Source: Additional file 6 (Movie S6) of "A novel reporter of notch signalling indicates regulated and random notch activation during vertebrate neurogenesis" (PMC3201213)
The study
The authors built a short-lived reporter of Notch activity and use it to follow Notch signalling in single neural progenitors of the embryonic chick spinal cord, in relation to cell division.

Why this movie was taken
It is one of several example lineages tracked in cultured neural tube slices. Embryos were electroporated with two plasmids at stage HH8-HH11. pHes5-VNP makes an unstable, nuclear Venus protein from the promoter of the Notch target Hes5-1 (green, Notch reporter). pCAG-CherryNLS makes a stable nuclear red protein in all electroporated cells (red, tracer). No Notch manipulation is described for these live-imaging slices. Blue dots mark the lineage being analysed. Basal is left, apical right. Wide-field, deconvolved, maximum projections of 30 planes 1.5 µm apart. The printed clock runs from -4 to 15 h, about 10 min per frame; zero is probably the tracked cell's mitosis, the reference point in the paper's charts. No scale bar.

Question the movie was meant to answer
When, relative to cell division, is the Notch reporter on or off in the marked cell and its progeny?

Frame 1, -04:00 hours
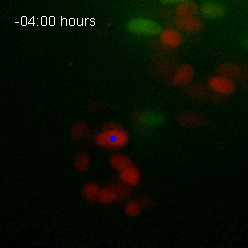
The chick neural tube at this stage is a pseudostratified epithelium, in which each progenitor spans from the apical lumen to the basal surface. Its nucleus is known to move between them with the cell cycle, replicating DNA basally and dividing apically. Delta ligands on neighbouring cells activate Notch, whose cleaved intracellular domain switches on targets such as Hes5-1, holding cells as progenitors; cells that lose the signal tend to become neurons. Because VNP is unstable, Venus should follow recent Hes5-1 promoter activity with a lag for synthesis, maturation and decay, while stable CherryNLS identifies electroporated cells whatever their Notch state. The test is whether signalling switches on or off around mitosis, and whether daughters differ.

Four hours before the presumed division, the marked progenitor has strong CherryNLS but no detectable Venus, so its Notch response is probably off or below detection. Its smooth nucleus, elongated along the apicobasal axis, is in interphase and lies basal to many labelled nuclei, so it probably still has to travel apically. A few other cells do carry Venus, one of them strongly, so the reporter works in this slice and Notch activity differs between cells. The marked cell could, however, have received little reporter plasmid; later Venus in its lineage would rule that out.

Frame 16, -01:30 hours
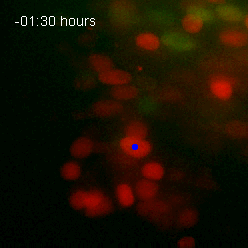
The marked progenitor is still in interphase, and its nucleus is moving apically, as expected of a G2 cell approaching mitosis. It advances gradually, by less than one nuclear length, while labelled neighbours on its basal side stay put or shift basally, so tissue drift alone does not explain the movement. It remains oval, with no rounding or chromatin condensation yet.

From about -03:00, a faint Venus-positive body crosses the marked nucleus, coming from its apical flank, and from -02:40 it lies over and beyond the nucleus's basal half. It travels basally while the marked nucleus travels apically, and its outline does not match the nucleus, so it is most likely another, out-of-focus cell. The marked progenitor itself gives no sign of a Notch response.

The strongest Venus-positive cell loses about a fifth of its signal as its nucleus shifts apically, and the one nearest the marked cell dims by a similar amount, while other Venus-positive cells farther away hold or brighten. General bleaching is therefore unlikely. Falling Hes5-1 promoter activity with Venus turnover would fit, but a change of depth would too, and the decline is too small to show that these responses are ending. CherryNLS meanwhile brightens in many cells.

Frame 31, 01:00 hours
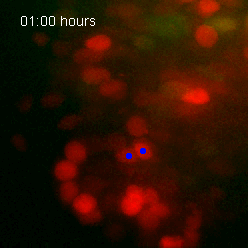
The marked progenitor divides, confirming clock zero as its mitosis. Its nucleus stays compact until -00:50. By -00:40 CherryNLS has dispersed through a larger, rounded cell, the sign of nuclear envelope breakdown, since the NLS can no longer hold it in a nucleus. Two daughters are distinct by 00:10, one lying more basally. By 01:00 CherryNLS has become concentrated again in two small nuclei, so envelopes have re-formed and import has resumed. The apical daughter looks brighter, perhaps through depth or import timing; this says nothing about fate. Division occurs near the nucleus's last interphase position, but the lumen is unlabelled, so its distance from the apical surface is uncertain.

Neither daughter shows clear Venus. The faint Venus-positive body stays basal to the mitotic cell until about -00:20, crosses it at 00:00 and lies apical to both daughters from about 00:20. It moves independently of the division, which confirms that the tint belongs to another cell. Dispersal and the usual mitotic shutdown of transcription could still hide weak expression. In another lineage of this study whose mother was strongly Venus-positive (Movie S4), Venus stayed visible through mitosis and in both daughters, so a strong response here would not have been missed.

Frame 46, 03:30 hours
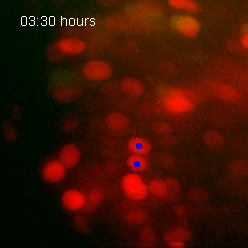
Both daughters are now in interphase, probably early G1, and neither shows Notch reporter activity above the surrounding haze. CherryNLS in the basal daughter catches up with its sister by about 01:20, and both nuclei become well-defined ovals. The earlier brightness difference was therefore transient, consistent with import timing or depth rather than unequal inheritance.

With nuclei intact for over two hours, mitotic dispersal no longer explains the missing Venus. Hes5-1 promoter activity is probably low in both cells, though reporter lag or a missing reporter plasmid remains possible. The sisters do not yet differ in Venus.

Their nuclei stay adjacent. The daughter born more basally draws level with its sister at about 02:20, falls behind again, and is level once more at 03:30, so the birth order along the apicobasal axis is being lost. Several other labelled nuclei shift basally, but the daughters do not follow as a pair, so the basal return expected after an apical division is not yet evident. Faint Venus appears in the basal region, showing that the reporter remains detectable elsewhere. The Venus-tinted nucleus far from the lineage probably overlaps a neighbouring Venus-positive cell, so it is not clear evidence of new activation.

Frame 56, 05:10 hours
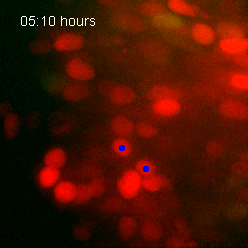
The sister nuclei swap order along the apicobasal axis and part, but both remain Notch reporter-negative. Side by side at 03:30, they separate steadily until about 04:40, ending roughly one nuclear length apart. The daughter that was born more basally moves apically past its sister and then levels off; the daughter born more apically shifts basally, mostly after 04:20. Many neighbours drift basally too, so part of the basal move may be shared tissue movement, whereas the other sister's apical shift runs against it. The daughter that is now basal may be starting its expected G1 return, with crowding perhaps displacing its sister, but since the order has just reversed, position at birth or now does not reveal fate. From here, apical and basal daughter refer to these new positions.

Five hours after mitosis, neither nucleus shows Venus above haze. Reporter lag is becoming a weaker explanation for the silence; low Hes5-1 promoter activity or missing reporter plasmid remain possible.

Far from the lineage, the Venus-positive nucleus and its CherryNLS-rich neighbour slide apart, leaving the latter without obvious Venus. This confirms that its earlier tint was overlap, not Notch activation.

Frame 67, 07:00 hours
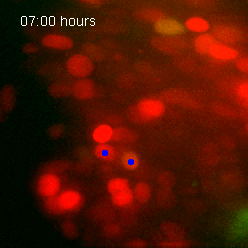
The apical daughter, the one born more basally, switches on the Notch reporter in interphase, more than six hours after mitosis, while its sister stays silent. Venus first stands out in its nucleus at about 06:40 and is stronger by 07:00. The signal fills the nuclear outline and moves with it, so overlap with another cell is unlikely. Because Venus must be made and mature, Hes5-1 promoter activity probably began somewhat earlier. This shows that the lineage carries reporter plasmid, so the earlier silence more likely reflects low promoter activity. The sisters now differ, perhaps because they receive different Delta input, but the basal daughter could simply lag or have inherited fewer plasmid copies.

The separation noted at 05:10 was temporary: the sisters stay apart until about 06:00, then the apical nucleus moves back basally. Both shift basally after 06:40 while several neighbours hold position, so this looks like genuine basal return.

A rounded, intensely CherryNLS-rich cell comes into view beside the sisters within about 20 minutes around 05:30, so it has probably moved in from another depth. It then travels basally past the apical daughter and reaches the basal one by 07:00. It moves much faster than the nuclei around it and carries no obvious Venus.

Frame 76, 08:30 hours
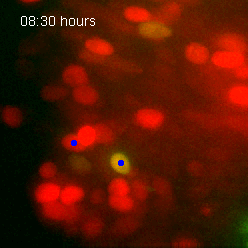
The apical daughter sustains and strengthens its Notch response, while its sister remains silent. Venus rises steadily in the apical daughter until it is prominent alongside CherryNLS by 08:30. Because VNP is short-lived, this climb means that synthesis and maturation are outpacing decay, so Hes5-1 promoter activity has probably been sustained rather than a brief pulse. The basal daughter still lacks Venus nearly two hours after its sister's onset, making a short lag less likely; low Notch input or too little reporter plasmid remain possible.

The sister nuclei also separate again. The basal nucleus continues basally, whereas its sister follows only until about 08:00 and then stalls. Several neighbours hold their apicobasal position, supporting individual nuclear migration. Venus alone does not establish either daughter's fate.

A nearby unmarked nucleus, weak in CherryNLS, gradually becomes visible with Venus. It may be activating Notch too, or moving into better focus.

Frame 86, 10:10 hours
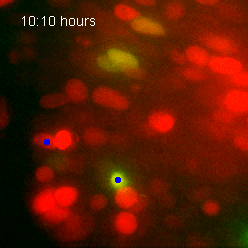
The sisters' difference in Notch response widens. Venus in the apical daughter climbs further to about 10:00, so synthesis still outpaces decay, and its balance with CherryNLS shifts strongly toward the reporter. The basal daughter remains without Venus about ten hours after mitosis. Delay is still possible: in another lineage of this study (Movie S8) the second sister switched on about eight hours after the first. Too little plasmid is not excluded either.

The Notch-active nucleus drifts basally until about 09:50 and becomes tapered, then between 10:00 and 10:10 moves most of a nuclear length along the epithelium and back apically, toward its tapered end. It now looks smaller and rounder, with a diffuse halo. It has probably squeezed between neighbours into another depth or turned end-on; shrinkage is less likely, and nothing shows division. Its sister moves basally, mostly after 09:20, while cells nearby at the basal side largely stay put.

The CherryNLS-rich cell beside the basal daughter moves about one nuclear length apically within ten minutes, abuts the Notch-active nucleus at 09:00, and returns to the basal daughter by about 10:00. This explains the extra CherryNLS at 09:00 and is unlike the slower movement of the surrounding nuclei.

Elsewhere two adjacent nuclei become Venus-positive, so a second site probably responds, although overlap blurs their individual levels. The faint nucleus between the sisters dims a little but keeps its Venus, so it probably has a weak, continuing response.

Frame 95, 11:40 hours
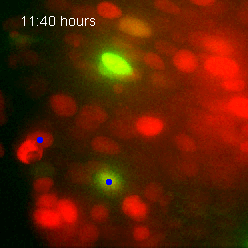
The apical daughter keeps its Notch response, although its Venus looks dimmer by 11:40. The nucleus blurs after about 11:00, CherryNLS weakens in step with Venus, and Venus summed over the nucleus and its halo stays nearly constant. Movement out of focus therefore explains most of the dimming, and a fall in Hes5-1 promoter activity is not needed, although the climb has slowed. The rounding noted at 10:10 does not progress to condensation or division.

The basal daughter remains Venus-negative near the most basal labelled nuclei more than eleven hours after mitosis, so the sisters still differ. Its CherryNLS-rich neighbour swells, develops dark cavities by about 11:00 and passes to its basal side by 11:40. This cell is probably vacuolating or dying, though its fate is unresolved.

At the second site, the rise that began before 10:10 steepens between 10:20 and 11:00, mainly in one of the two overlapping nuclei, until its Venus reaches the display limit; its later level cannot be read reliably. This confirms a strong response there and shows that cells activate the reporter at different times.

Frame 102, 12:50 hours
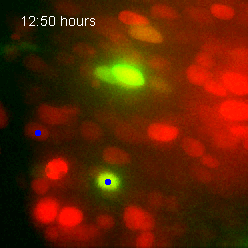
The apical daughter's Notch response grows further, more than twelve hours after mitosis. Its nucleus regains a compact outline from about 12:20, and by 12:50 Venus is brighter than at any earlier time, with the halo contracting around it. CherryNLS recovers in parallel, so the dimming at 11:40 was mostly loss of focus. Venus summed over nucleus and halo also exceeds its earlier level, which suggests that synthesis still outpaces decay. The nucleus holds its apicobasal level and is round, but shows no envelope breakdown or division.

The basal daughter, now clear of its CherryNLS-rich neighbour, is plainly Venus-negative and stays near the basal edge. The sisters' difference persists.

That neighbour moves away along the basal side and then apically, alternating between round and elongated shapes while its dark cavities shift. It has not fragmented, so death is less certain; a stressed or detached cell is possible.

At the second site, a dimmer Venus-positive nucleus emerges basal to the bright one, showing that both neighbours have responded, to different degrees. From about 12:10 a third, fainter nucleus gains Venus just apical to them, so the responding group is probably growing, unless this nucleus is only moving into focus.

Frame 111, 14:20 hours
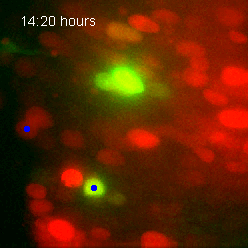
The Notch response in the apical daughter is now sustained rather than clearly rising: Venus peaks near 13:20 and stays strong to 14:20, more than seven hours after its onset, with only short fluctuations as the nucleus sharpens and blurs. Its brightest parts reach the display limit, so a slow further rise could be hidden. Because VNP is unstable, holding this level probably requires continued Hes5-1 promoter activity. The nucleus remains round and intact, so the cell has not entered another mitosis. It shifts basally mainly after 14:00, while the dim CherryNLS-labelled nucleus beside it barely moves, so this is probably individual nuclear migration.

The basal daughter settles slightly farther toward the basal edge after 13:20 and still shows no Venus, although a neighbouring nucleus now overlaps it. The sisters thus remain asymmetric in reporter activity; low Notch input is plausible, but unequal plasmid inheritance is still possible.

The cavity-bearing cell moves apically until it abuts the Notch-active daughter again, still without fragmenting; overlap alone cannot show signalling between them. A faint Venus-positive nucleus appears just apical to that daughter at 14:10 to 14:20, too briefly to distinguish activation from entry into focus. At the second site, the third nucleus keeps gaining Venus, which favours real activation.

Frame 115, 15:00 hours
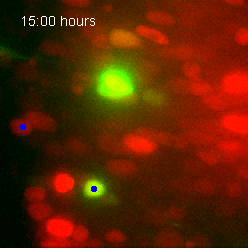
The two daughters end the movie with opposite Notch reporter states. The apical daughter still holds strong Venus in a round, intact nucleus more than eight hours after onset, which probably requires continuing Hes5-1 promoter activity. Its nucleus shifts slightly apically and returns by 15:00, so the basal shift noted at 14:20 does not develop. The basal daughter stays Venus-negative at the basal edge. That suits a cell with low Notch input leaving the progenitor pool, but without a neuronal marker its fate is a guess, and late activation or unequal plasmid inheritance remains possible.

In this lineage the reporter is thus off around mitosis and appears in one daughter only in later interphase. The responding daughter was the more basal of the two at birth.

The CherryNLS-rich cell touches the Notch-active daughter until 14:50, then retreats basally, rounder and without obvious cavities, so this contact lasted about half an hour. The faint Venus-positive nucleus apical to that daughter disappears by 14:30 and returns weakly at 15:00, as expected of a nucleus moving in and out of focus rather than one activating steadily. At the second site, the brighter nucleus moves basally until it covers its dimmer neighbour, so their levels can no longer be separated.

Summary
Progenitors of the chick neural tube move their nuclei along the apicobasal axis with the cell cycle, while Delta from neighbours activates Notch and targets such as Hes5-1. Unstable VNP reports recent Hes5-1 promoter activity; stable CherryNLS marks electroporated cells. At -04:00 the marked progenitor carries CherryNLS without clear Venus. Its nucleus moves apically, CherryNLS disperses at envelope breakdown by -00:40, and two daughters are distinct by 00:10. Both re-form nuclei by 01:00 and remain Venus-negative through 05:10. After 03:30 they swap order: the daughter born more basally passes its sister and becomes the apical one. That daughter switches on Venus at about 06:40. The signal climbs to about 10:00, seems to dip near 11:40 mainly through focus loss, rises again to about 13:20 and remains strong to 15:00, which probably requires continued Hes5-1 promoter activity. Its sister never shows Venus and moves to the basal edge. The positive daughter also shifts basally but stays farther from that edge. At a second site, Venus rises from about 09:00, most steeply between 10:20 and 11:00, and a third nucleus there follows from about 12:10, so cells respond at different times.

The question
The movie answers partly. The reporter is undetected in the marked progenitor before mitosis; a faint tint from about -03:00 belongs to another cell that crosses it. It is off in both daughters until about 06:40. One daughter then stays on to the end; the other stays off (-04:00, 03:30, 08:30, 11:40, 15:00). The timing of visible Venus is clear, but Hes5-1 promoter activity must begin earlier because Venus has to be made and mature. Whether the silent daughter lacks Notch signalling, lacks enough reporter plasmid or is only late is unresolved: in Movie S8 of the same study the second sister switched on about eight hours after the first. Neither daughter divides again, so reporter behaviour at the next mitosis is unknown, and one lineage cannot establish a rule.

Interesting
1. The sisters exchange apicobasal order before they differ in Venus. The daughter born more basally becomes the Notch-active one, and the daughter born more apically reaches the basal edge without Venus and may be leaving the progenitor pool. The positions are clear, but the link to fate is a guess. Position at birth did not match later position here, so the difference could come from later Delta contacts or from unequal inheritance, as proposed for mitochondria in chick progenitors (PMC12706016). Staining the tracked cells for Sox2 and HuC/D, with and without a Notch inhibitor, would test it.

2. Two touching nuclei at the second site both carry Venus, one much more strongly, and a third gains it beside them. They could share a Delta-rich neighbour, or the first two could be sisters responding unequally. I am fairly sure they respond, but their relationship is unknown, and plasmid dose could explain the levels. Lineage tracking with a Delta1 reporter and a constitutive unstable control would help.

3. A rounded CherryNLS-rich cell enters the scene at about 05:30, moves basally past the sisters, touches the Notch-active daughter at 09:00, develops dark cavities by about 11:00, touches that daughter again at 14:20 to 14:50 and is rounded without obvious cavities at 15:00. Its fast travel in both directions is unlike a migrating progenitor nucleus. Stress, detachment or a migrating phagocyte are possible; confidence is low. Venus was already on before the first contact, so these contacts did not start it. Membrane, caspase and macrophage markers would distinguish the possibilities.

